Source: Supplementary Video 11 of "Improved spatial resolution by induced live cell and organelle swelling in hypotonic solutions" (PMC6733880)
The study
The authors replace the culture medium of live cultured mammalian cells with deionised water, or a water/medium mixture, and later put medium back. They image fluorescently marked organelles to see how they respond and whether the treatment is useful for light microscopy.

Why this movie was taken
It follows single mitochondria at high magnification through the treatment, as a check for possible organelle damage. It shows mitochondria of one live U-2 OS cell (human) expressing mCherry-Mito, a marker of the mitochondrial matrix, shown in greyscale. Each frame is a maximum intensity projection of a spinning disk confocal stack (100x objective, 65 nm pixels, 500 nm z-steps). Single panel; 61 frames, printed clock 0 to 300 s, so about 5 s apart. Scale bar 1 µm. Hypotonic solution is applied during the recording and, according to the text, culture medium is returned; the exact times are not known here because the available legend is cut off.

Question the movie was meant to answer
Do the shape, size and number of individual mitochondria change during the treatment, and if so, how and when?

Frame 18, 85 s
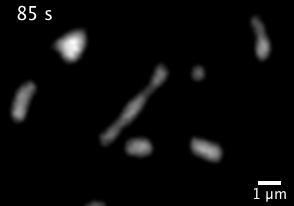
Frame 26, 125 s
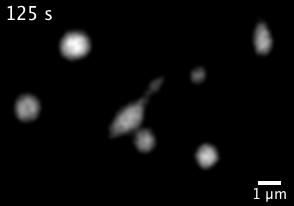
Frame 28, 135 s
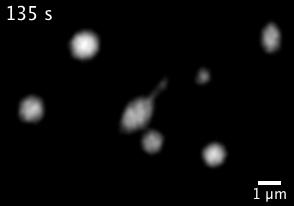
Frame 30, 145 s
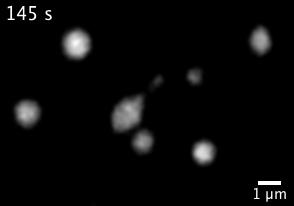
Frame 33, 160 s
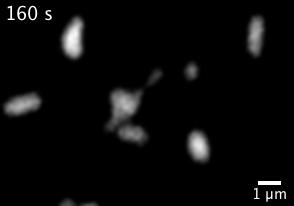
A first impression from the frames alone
The tip of a draining mitochondrion stays in place and the trunk later refills along the same line, as if a tether kept its place. Seen: from about 85 s the tip on the short-rod side moves only a few tenths of a µm while the lower end retracts further. Its lobe drains to a faint bead by 145 s. From 160 to 190 s matrix signal refills the line between body and bead, and the recovered arm ends close to the same place. Inference: the tip was held by something outside the matrix (microtubule, ER contact or other anchor), and a tube too thin to show matrix marker bridged the 145 s gap. If so, a rounded mitochondrion may keep a hidden skeleton of tethers that guides its recovery. That would help explain recovery in about 30 s. Shared drift and later bending limit the precision.

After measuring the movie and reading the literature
Drained mitochondrial arm refills in place
In water, one arm of a swelling mitochondrion drained into a thin tail, and it refilled along the same line when medium returned; one measured tube in another cell kept its outer membrane while its inside emptied, but no evidence shows that the tip was tied down.

The two tests that would settle the first reader's idea cannot be run here. This movie has no outer-membrane marker and no label for microtubules or ER. The one test that can be run, whether the tip is steadier than other ends, came out against it.

A mitochondrion is a double-membraned tube filled with matrix. In water these tubes shorten and round up. In the longest one (1 of 1), a lobe at the upper end empties into the body through a thin neck, and after medium returns at 150 s the arm refills. The lobe's share of signal drops from about 0.26 at 85 s to 0.05-0.07 at 130-150 s. The link nears zero only at 145-150 s, on a clipped background.

The tip is not fixed. It pulled in 0.9 µm at 45-85 s and 0.3-0.5 µm more by 150 s, against about 1 µm for the lower end; 2 to 6 of 12 other ends moved less. The refilled tip was 0.25 µm from its 85 s place at 180 s, before the arm bent.

Could a hidden tube bridge the gap? In Video 10, one of two measured RPE-1 segments kept a steady outer membrane while matrix contrast fell from 12.7 to 1.9 and then rose to 20 after medium returned. Contrast had already begun to rise by 195 s, probably from a neighbour. The other segment showed no clean drain. One N2a tail is matrix-poor, but its refilling could not be measured, and a whole-panel search found no general build-up of matrix-poor membrane. So the bridge is plausible here, shown in one tube elsewhere, and not shown to be common.

The wider idea, tethers that guide recovery of round mitochondria, is not supported. Three of three that rounded up turned 34-47 degrees; the one that stayed oval turned 11-20 degrees. Four objects decide little, but the trend points to leftover shape rather than to tethers.

Drainage from a small lobe to a larger body, with a surviving tail, explains what is seen without an anchor. The cause is untested.

The authors report no fragmentation and recovery of size, and Fig. S7 shows this field. Figs 3 to 7 show nothing on drained tails. The nearest work opened is the pearling review PMC13627768; matrix-free tails pulled by force are in PMC10998583. What remains new is one drain-and-refill event and one outer-membrane example. Next: compare re-extension angle with leftover outer membrane in raw two-colour stacks, then test nocodazole.

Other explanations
1. Tip held by an outside anchor (microtubule, motor, ER contact). For: retraction is uneven, tip 0.3-0.5 µm and lower end 1.0 µm; a tense thin tail should pull in unless something resists. Against: the tip moved 0.9 µm before 85 s and kept moving until 135 s; 2-6 of 12 other ends were steadier. Untested directly. About 25%.

2. Hidden tethers guide rounded mitochondria generally. Against: 3 of 3 that became round (axis ratio 1.05-1.13 at 150 s) turned 34-47 degrees between 85 and 165 s; the one that stayed oval (1.25) turned 20 degrees (11 by 170 s). The same at four thresholds. One of the three is a clump of rods, and random turns would average 45 degrees, so n = 4 decides little. About 7%.

3. Fission then re-fusion. For: matrix near zero at 145-150 s. Against: link at 140 and 155-160 s, clipped background, one measured outer-membrane bridge elsewhere. About 15%.

4. Drift, focus or projection illusion. For: shared excursion, maximum projections. Against: drainage runs over many frames in this lobe and refilling follows medium return. About 5%.

5. Another tubule crossed the place by chance; several appear at 165-180 s. Against: signal grows from the bead and the body along one line. About 10%.

Rivals 1 and 2 can coexist with the main explanation.

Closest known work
Nearest opened: PMC13627768 (passages), a review of mitochondrial pearling. Same: rapid, often reversible beading of a continuous contour, tied to osmotic pressure and tension. Differs: no single lobe draining and refilling in place in the passages read. The primary papers it cites were not opened.

PMC10998583 (opened, passages): thin tails on round bodies, and matrix-free outer-membrane tubules pulled out by force. Differs: tails are pulled out and often cut, not left behind by swelling and refilled.

PMC5762872 (opened, passages): uncoupled mitochondria shorten without fission, with very thin continuous matrix. Differs: uncoupler, no refilling.

PMC11069511 (opened, passages): hypotonic giant organelle vesicles and their tension. Differs: no recovery in cells.

PMC7478960 and PMC6013701 (abstracts only): kinesin-driven tubules at ER contacts, and unequal tip motion on microtubules; leads for an anchor.

Left as new: one lobe that drains and refills in place during a water and medium cycle, and one measured tube showing the outer membrane kept meanwhile.

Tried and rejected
Raw bead brightness: bleach-corrected, so the lobe's share was used. Raw tip position: shared excursion. Axis tracking after merging of objects. RPE-1 right segment: no clean drain, neighbouring bead. Whole-panel matrix-poor outer-membrane fraction: no rise during water; its later RPE-1 rise (0.15-0.22 at 270-315 s) comes with more noise. N2a tail refill: dropped, the ridge jumps to neighbouring beads. N2a frames come in identical pairs, so 30 s sampling. Tip at 170-175 s includes the short rod. My earlier statement that the upper-right mitochondrion kept its axis within 10 degrees: corrected to 11-20 degrees. My earlier count of 2 of 2 sister movies: withdrawn.

